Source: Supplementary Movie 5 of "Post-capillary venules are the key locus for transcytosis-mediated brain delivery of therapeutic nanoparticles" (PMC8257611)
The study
The authors use two-photon microscopy through a cranial window over the mouse somatosensory cortex to follow liposome nanoparticles injected into the blood. The liposomes carry antibodies (RI7217) against the transferrin receptor, meant to engage the receptor-mediated transport pathway of brain endothelial cells, and the authors compare how different vessel types handle them.

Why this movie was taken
It illustrates how single nanoparticles were tracked by hand at a capillary segment of a living mouse. The signal, in greyscale, is RI7-L-A550: nanoparticles with the dye Atto 550 in their lipid membrane. Particles still circulating in the blood carry the same dye. Left panel: the recording, with coloured circles around example nanoparticles. Right panel: crosses at the positions of those same nanoparticles, without the image. Tracking recordings were made 2–3 h after injection, one frame every 30 s for 30 min; the printed clock runs from 0.0 to 29.5 min. Scale bar 20 µm. The mouse strain for this recording is not stated.

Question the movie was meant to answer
Do individual nanoparticles at the vessel wall change position over half an hour, and if so, how far and in which direction?

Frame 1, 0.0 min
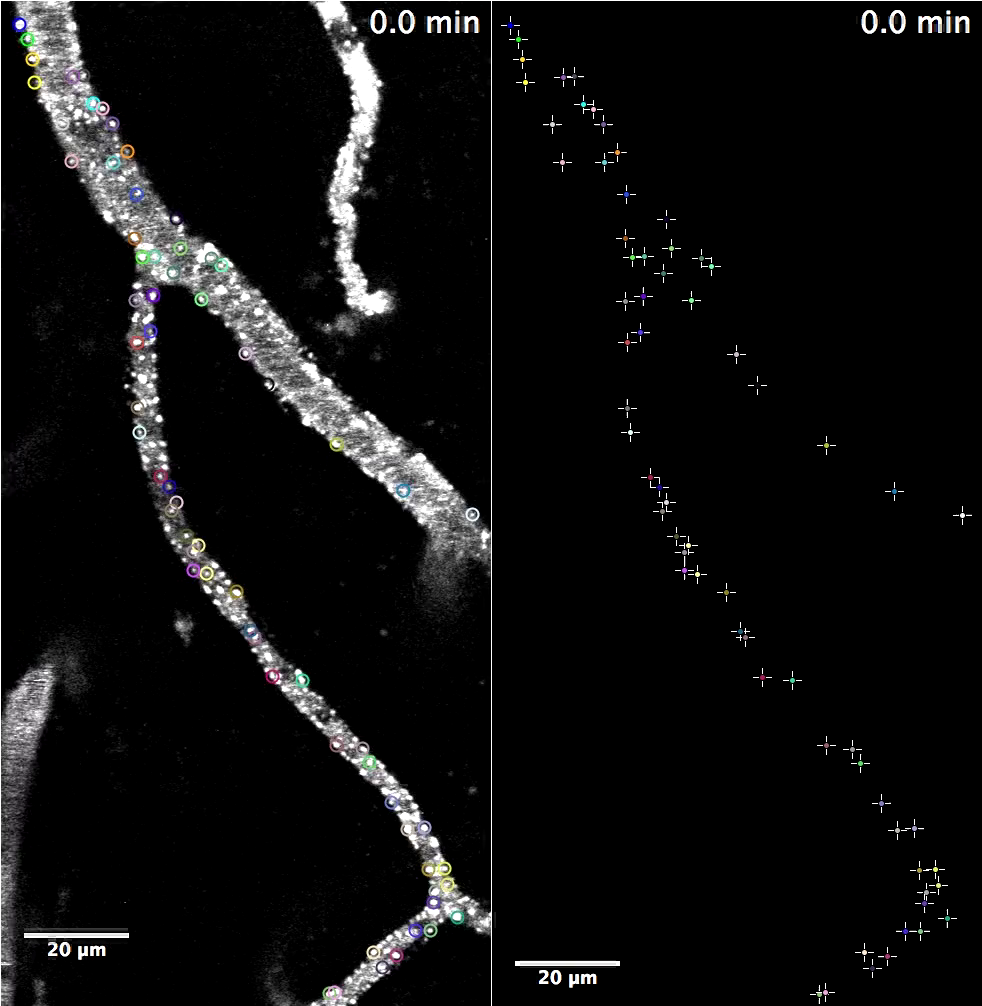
The brain endothelium forms a thin, tight-junction-sealed wall between blood and cortex, and these cells take up iron by binding transferrin at its receptor and internalising the complex in clathrin-coated vesicles. RI7217 on the liposomes should engage that same receptor, so a particle can adhere to the luminal membrane, enter endosomes, and then be recycled, degraded or possibly carried across. The recording asks whether particles at the wall stay put, travel within the endothelium, or leave it.

Two to three hours after injection, the system holds two particle pools. Circulating liposomes still fill the lumen, giving a diffuse haze that is streaked in the wider vessel (about 10 µm), probably because blood moves during the scan. Against it, discrete Atto 550 puncta stud the walls of this vessel and its narrow branch (about 5 µm), consistent with particles held by the endothelium. The narrow branch looks densely dotted along its length, including near its junctions, while the surrounding tissue is nearly dark, so no substantial parenchymal accumulation is detectable.

The endothelium is mostly thinner than this microscope can resolve, so one frame cannot separate surface-bound from internalised particles, nor a single liposome from a cluster. The marked puncta provide starting positions; movement is still unknown.

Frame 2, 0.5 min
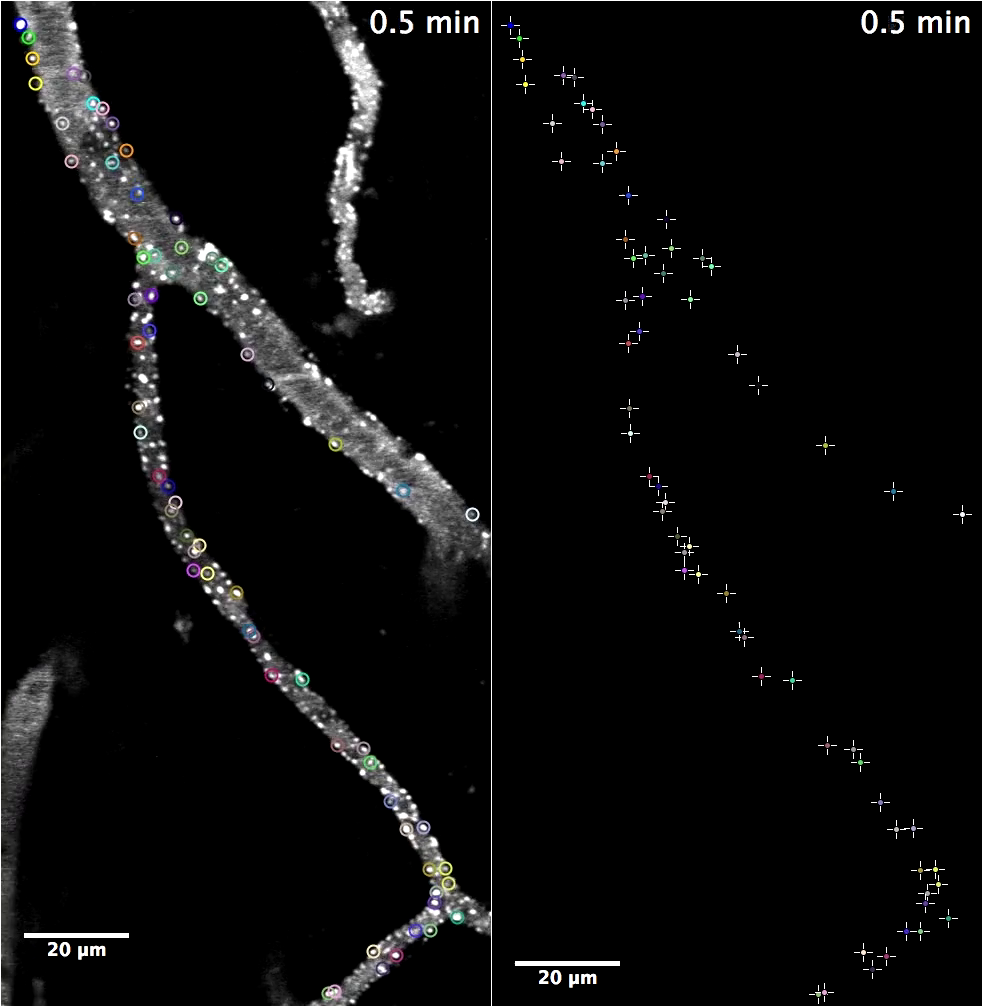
The endothelium is holding its particles in place. Over 30 s, the marked puncta, and many unmarked ones along the narrow branch and at the junctions, keep the same positions and neighbours, shifting by at most about 0.4 µm with no consistent direction. That is no more than residual tissue motion or manual marking error could produce, so I would not call it transport.

The stillness is still informative. Capillary blood typically moves at around a millimetre per second, so a free liposome would have left the field between frames. This supports the earlier reading that the puncta are retained by the wall, probably through transferrin receptors. A particle tethered at the luminal surface and one in a slow or stationary endosome would look alike here.

The lumen looks dimmer and smoother, but so do the puncta and the background; this probably reflects acquisition or processing rather than liposome clearance. The surrounding tissue shows no new puncta leaving the vessels.

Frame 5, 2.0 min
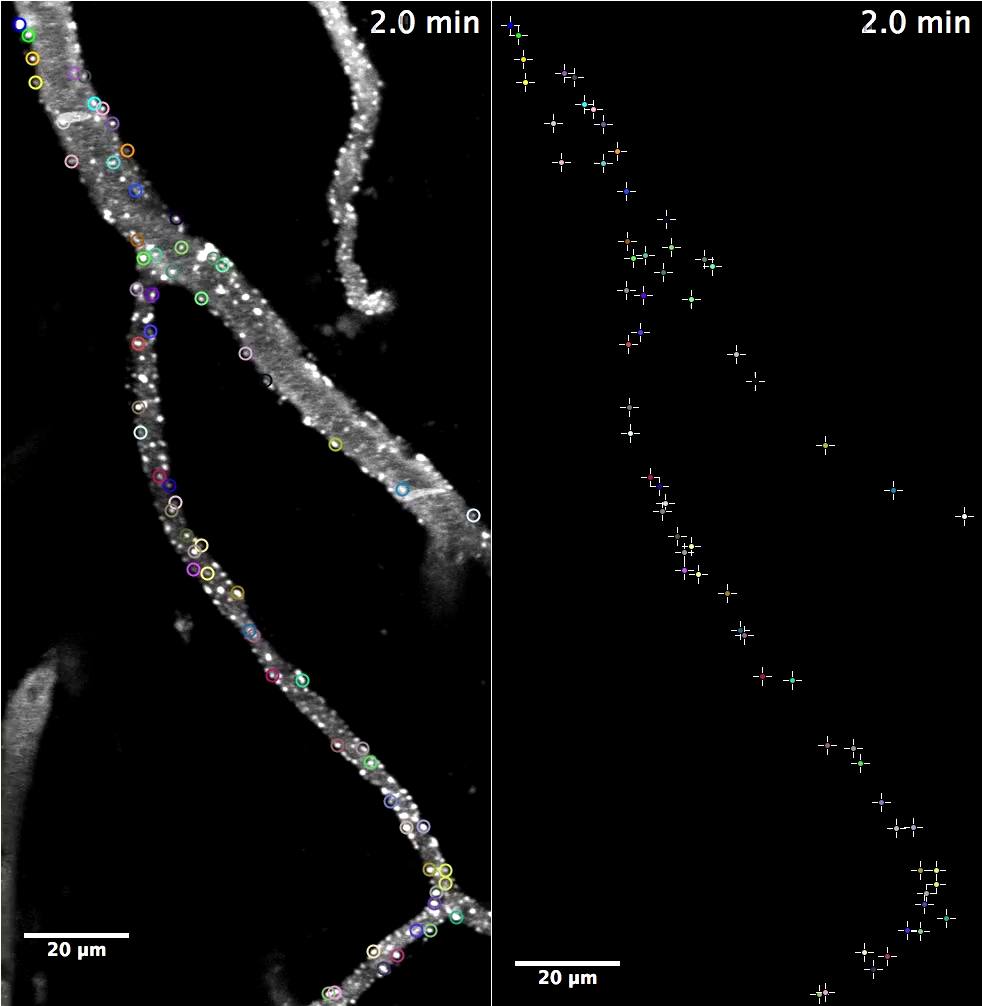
Most particles stay anchored to the endothelium, but a few now move. At the mouth of the narrow branch, one dim marked punctum advances about 2 µm along the wall toward the junction over 90 s, in successive steps, while its close neighbours barely shift, so tissue drift cannot explain it. It ends against a brighter, unmarked punctum that has not moved, so from here the two are hard to tell apart. Another on the wide vessel's wall shifts about 1 µm, less convincingly. At roughly 0.02 µm/s on average, this is far slower than blood. It could be an endosome moving intermittently on microtubules or a receptor-bound particle sliding on the luminal membrane; the direction alone does not decide, since flow direction is unknown.

The lumen behaves differently. Bright streaks cross the wide vessel at different places in single frames, probably passing blood cells or aggregates carrying liposomes. In the separate neighbouring capillary, bright luminal patches hold their places to 1.5 min and have largely dispersed at 2.0 min, leaving wall puncta; a transient flow stall that cleared is likely, though a lodged, liposome-laden cell is possible.

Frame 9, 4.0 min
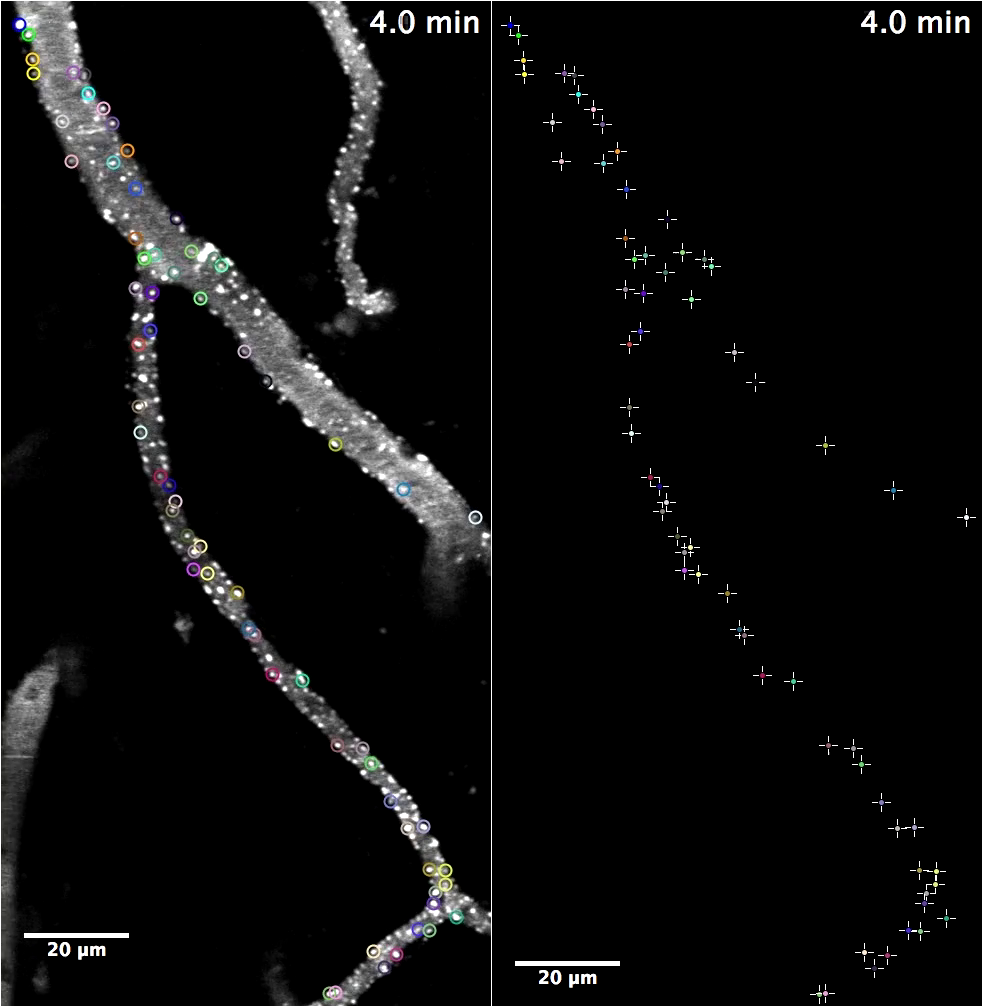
A minority of particles travel along the endothelium in short bursts separated by pauses, and not all in the same direction. Three marked puncta on the wide vessel relocate by about 1.5 to 2.3 µm. Two of them, on opposite walls, shift away from the junction in the same half minute, between 2.5 and 3.0 min, while neighbours a few micrometres away stay put. A third, at the junction, moves the other way along the vessel, mostly between 3.0 and 3.5 min. Each does most of its travel within one frame interval, and the mover at the mouth of the narrow branch has now nearly stopped.

Two steps in the same half minute could share a cause in the blood, such as a brief flow disturbance, but near neighbours did not respond. Opposed directions along one vessel also argue against uniform drag, although branching flow at the junction remains possible. Stop-and-go motion fits endosomes carried by motors along microtubules; surface hopping between receptors is not excluded. Averaged over 30 s, speeds reach about 0.05 to 0.06 µm/s, and faster steps would be hidden by this sampling.

Most narrow-branch particles remain fixed, and none visibly enters the parenchyma.

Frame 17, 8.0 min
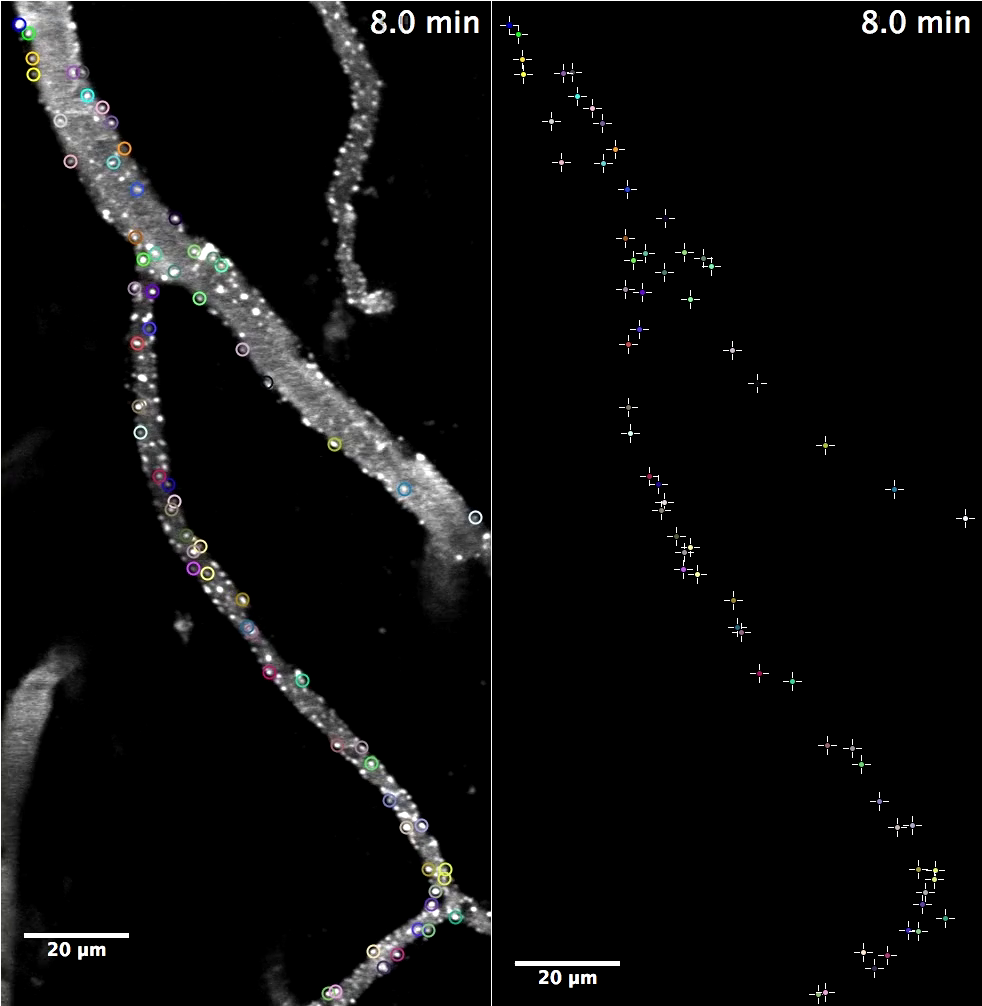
The endothelium now holds nearly all its marked particles in place: over four minutes most drift by about 0.5 µm or less, often together with their neighbours. One dim earlier mover on the wide vessel goes back almost to its start at 5.5 min, rests, and by 6.5 min is about 1.5 µm away again. Two favoured holding sites along the wall would explain this, though a switch of marked particle is possible. The other two stay at their new places.

Movement now appears in the narrow branch. One particle midway along it creeps almost 2 µm away from the wide vessel, mostly between 5.0 and 7.5 min, against the slight drift of its neighbours. Near the branch's far end, another shifts about 1 µm the opposite way, toward a marked particle that stays put; the two remain distinct. Opposite travel along one capillary further weakens steady drag by blood. Bidirectional endosome transport fits better; surface diffusion remains possible.

Outside the vessels, a dim two-lobed body about 7 µm long, beside the neighbouring capillary's end, turns to point toward the wide vessel. It is probably a motile perivascular or immune cell that is autofluorescent or has taken up label. No marked particle leaves a vessel.

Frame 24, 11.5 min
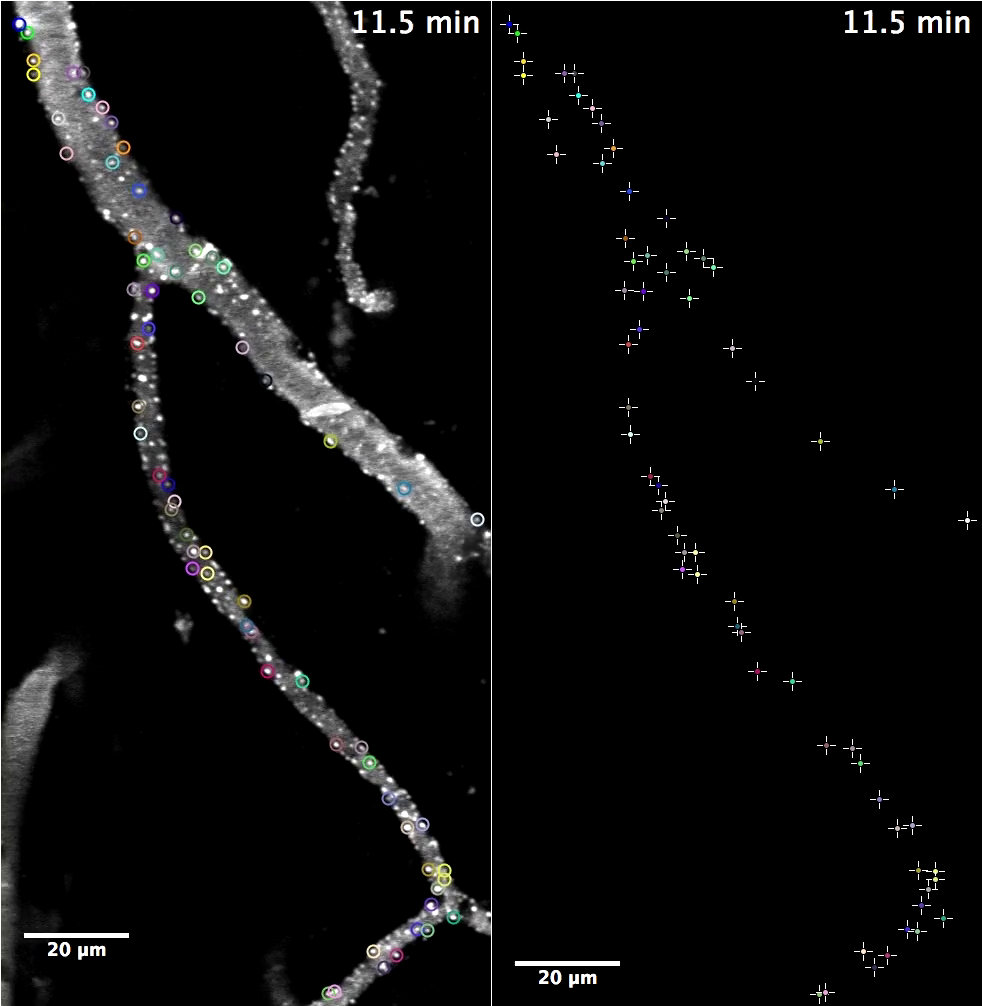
The endothelium continues the same stop-and-go handling, with a few particles moving while most stay anchored. In the narrow branch, the earlier mover now rests, and a different particle, about 11 µm nearer the wide vessel, takes over: it travels about 1.3 µm away from the wide vessel by 10.0 min, then pauses, while the particle beside it stays fixed. On the wide vessel, one wall particle barely moves for two minutes, then shifts about 1.6 µm away from the junction, roughly half of it in the last 30 s. Farther down this vessel, another creeps about 1 µm toward the junction, less clearly above residual drift.

Directed travel between pauses fits endosomes on microtubules, but so few steps cannot exclude diffusion along the membrane.

In the wide lumen, a bright body about 7 to 9 µm long appears at 10.0 and 11.5 min in nearly the same stretch, but is absent at 11.0. Passing blood cells or aggregates carrying liposomes are likely, flattened by line scanning. The cell-like body outside the neighbouring capillary now lies fully extended toward the wide vessel. No marked particle visibly enters the parenchyma.

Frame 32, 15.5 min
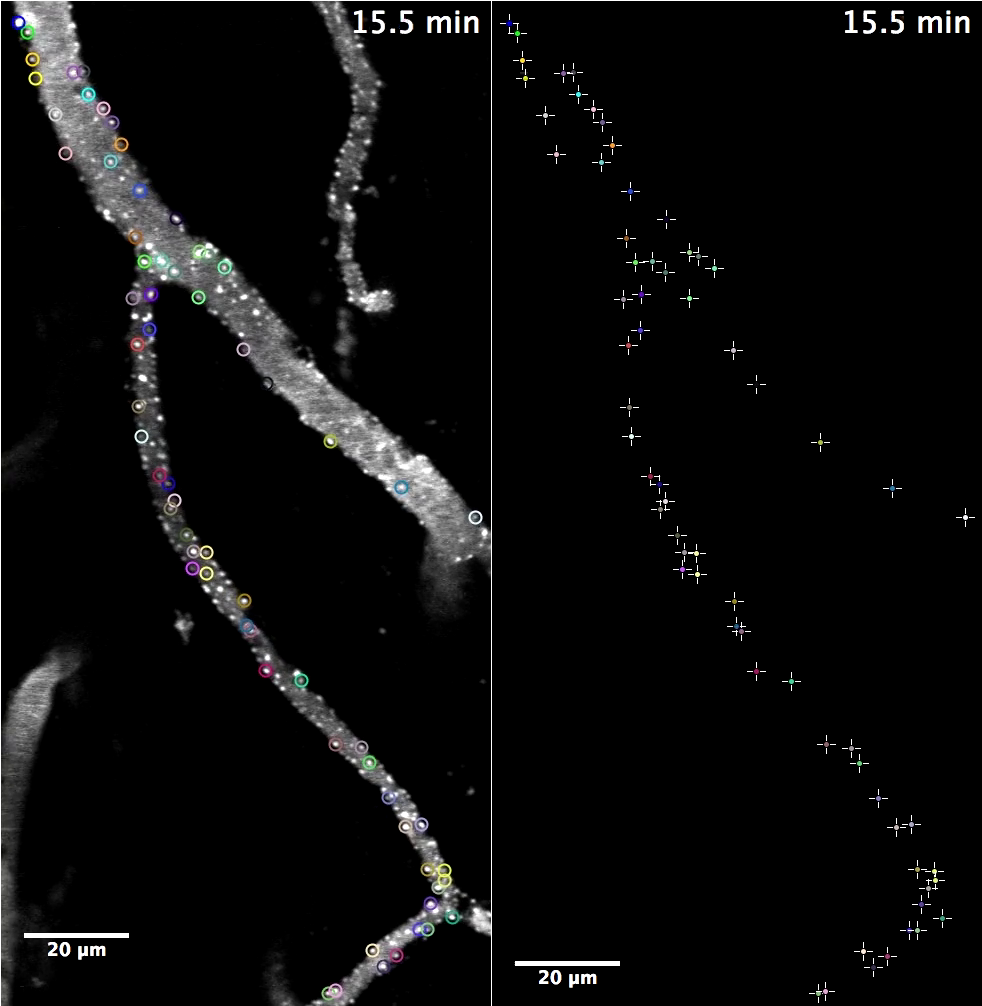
The endothelium still anchors most particles and moves only a few, now mainly around the wide junction. At the mouth of the narrow branch, the dim marked particle leaves from about 12.0 min, moves about 1.5 µm down the branch by 13.5 min, most of it before 13.0, then stops. The brighter punctum beside it stays behind, so the two were separate. Nearby, a junction particle relocates about 1.5 µm toward a nearly stationary neighbour, mostly near the end of the interval. On the junction's other side, two particles approach each other, their spacing falling from about 3.5 to 1.9 µm, mainly because one moves. They could be converging on a shared endosomal region, but they remain separate, so fusion is not shown. On the wide vessel, the particle that had switched between two places comes back again, to within 1 µm of its start by 15.5 min.

A brief burst followed by two minutes of rest fits an endosome briefly engaging a motor, though detachment and recapture at the luminal surface would look similar. Disturbed flow at the junction could also contribute. Below the branch mouth, the narrow branch is almost static.

The bright luminal body has gone, consistent with a transient passenger in blood. The parenchyma gains no detectable particles.

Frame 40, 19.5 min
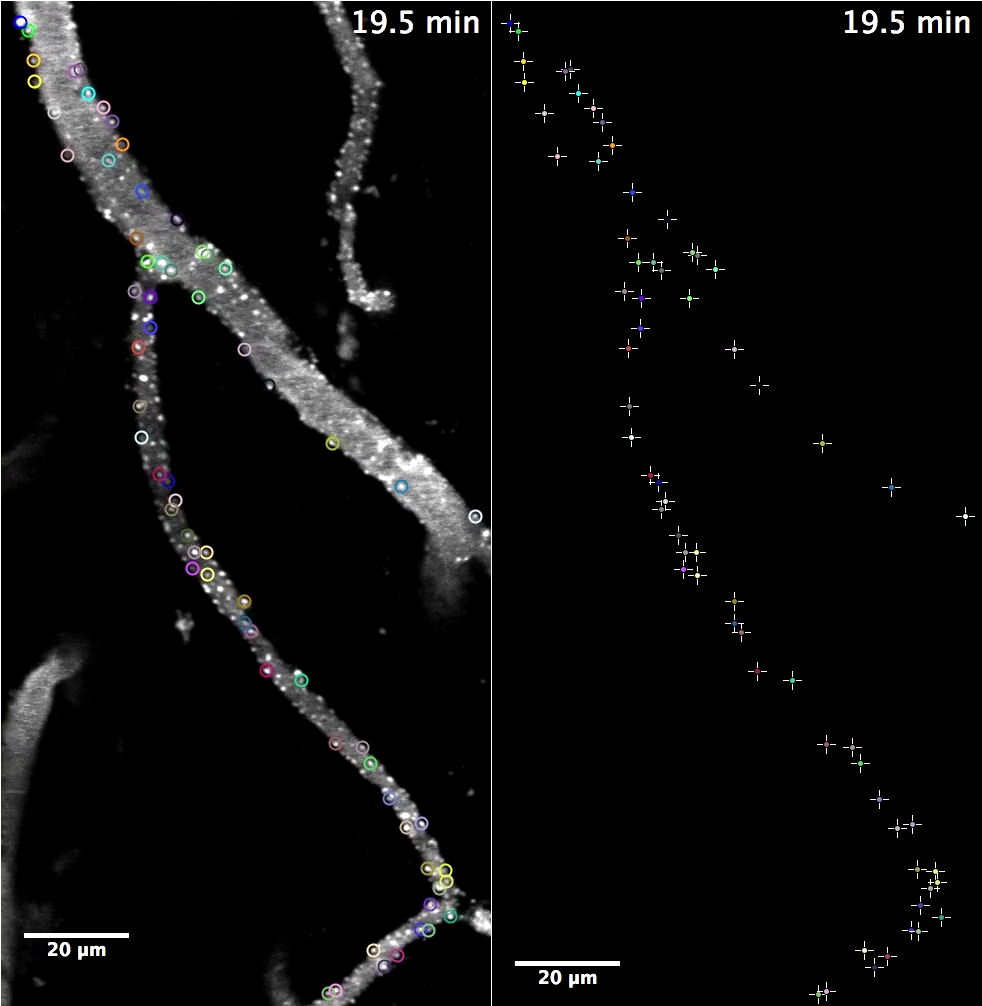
The endothelium is mostly in its holding phase: nearly all marked particles shift by less than about 0.8 µm in four minutes, within or close to residual drift and marking error. The clearest exception is the dim particle on one side of the narrow branch's mouth. It rests until 17.5 min, moves roughly 1.3 µm toward the junction within the next half minute, then stays, while the particle across from it shifts slightly the opposite way. If it is the one that earlier stepped down the branch, it has reversed. Reversal would fit an endosome switching motors, but also surface diffusion, and weakens steady flow drag. On the wide vessel, the repeatedly returning particle is back at its start by 16.0 min and remains there.

The converging pair at the junction closes further, from about 1.9 to 1.1 µm, and a second pair on the wide vessel's wall narrows similarly. These particles could be gathering in a shared endosomal region, but spacing alone cannot show fusion, and chance approach remains plausible.

Thin single-frame streaks cross the wide lumen at 16.0 and 17.5 min, probably fast-moving liposome-laden cells or aggregates. Outside the vessels, a small piece of the cell-like body's tip separates toward the wide vessel. No marked particle enters the parenchyma.

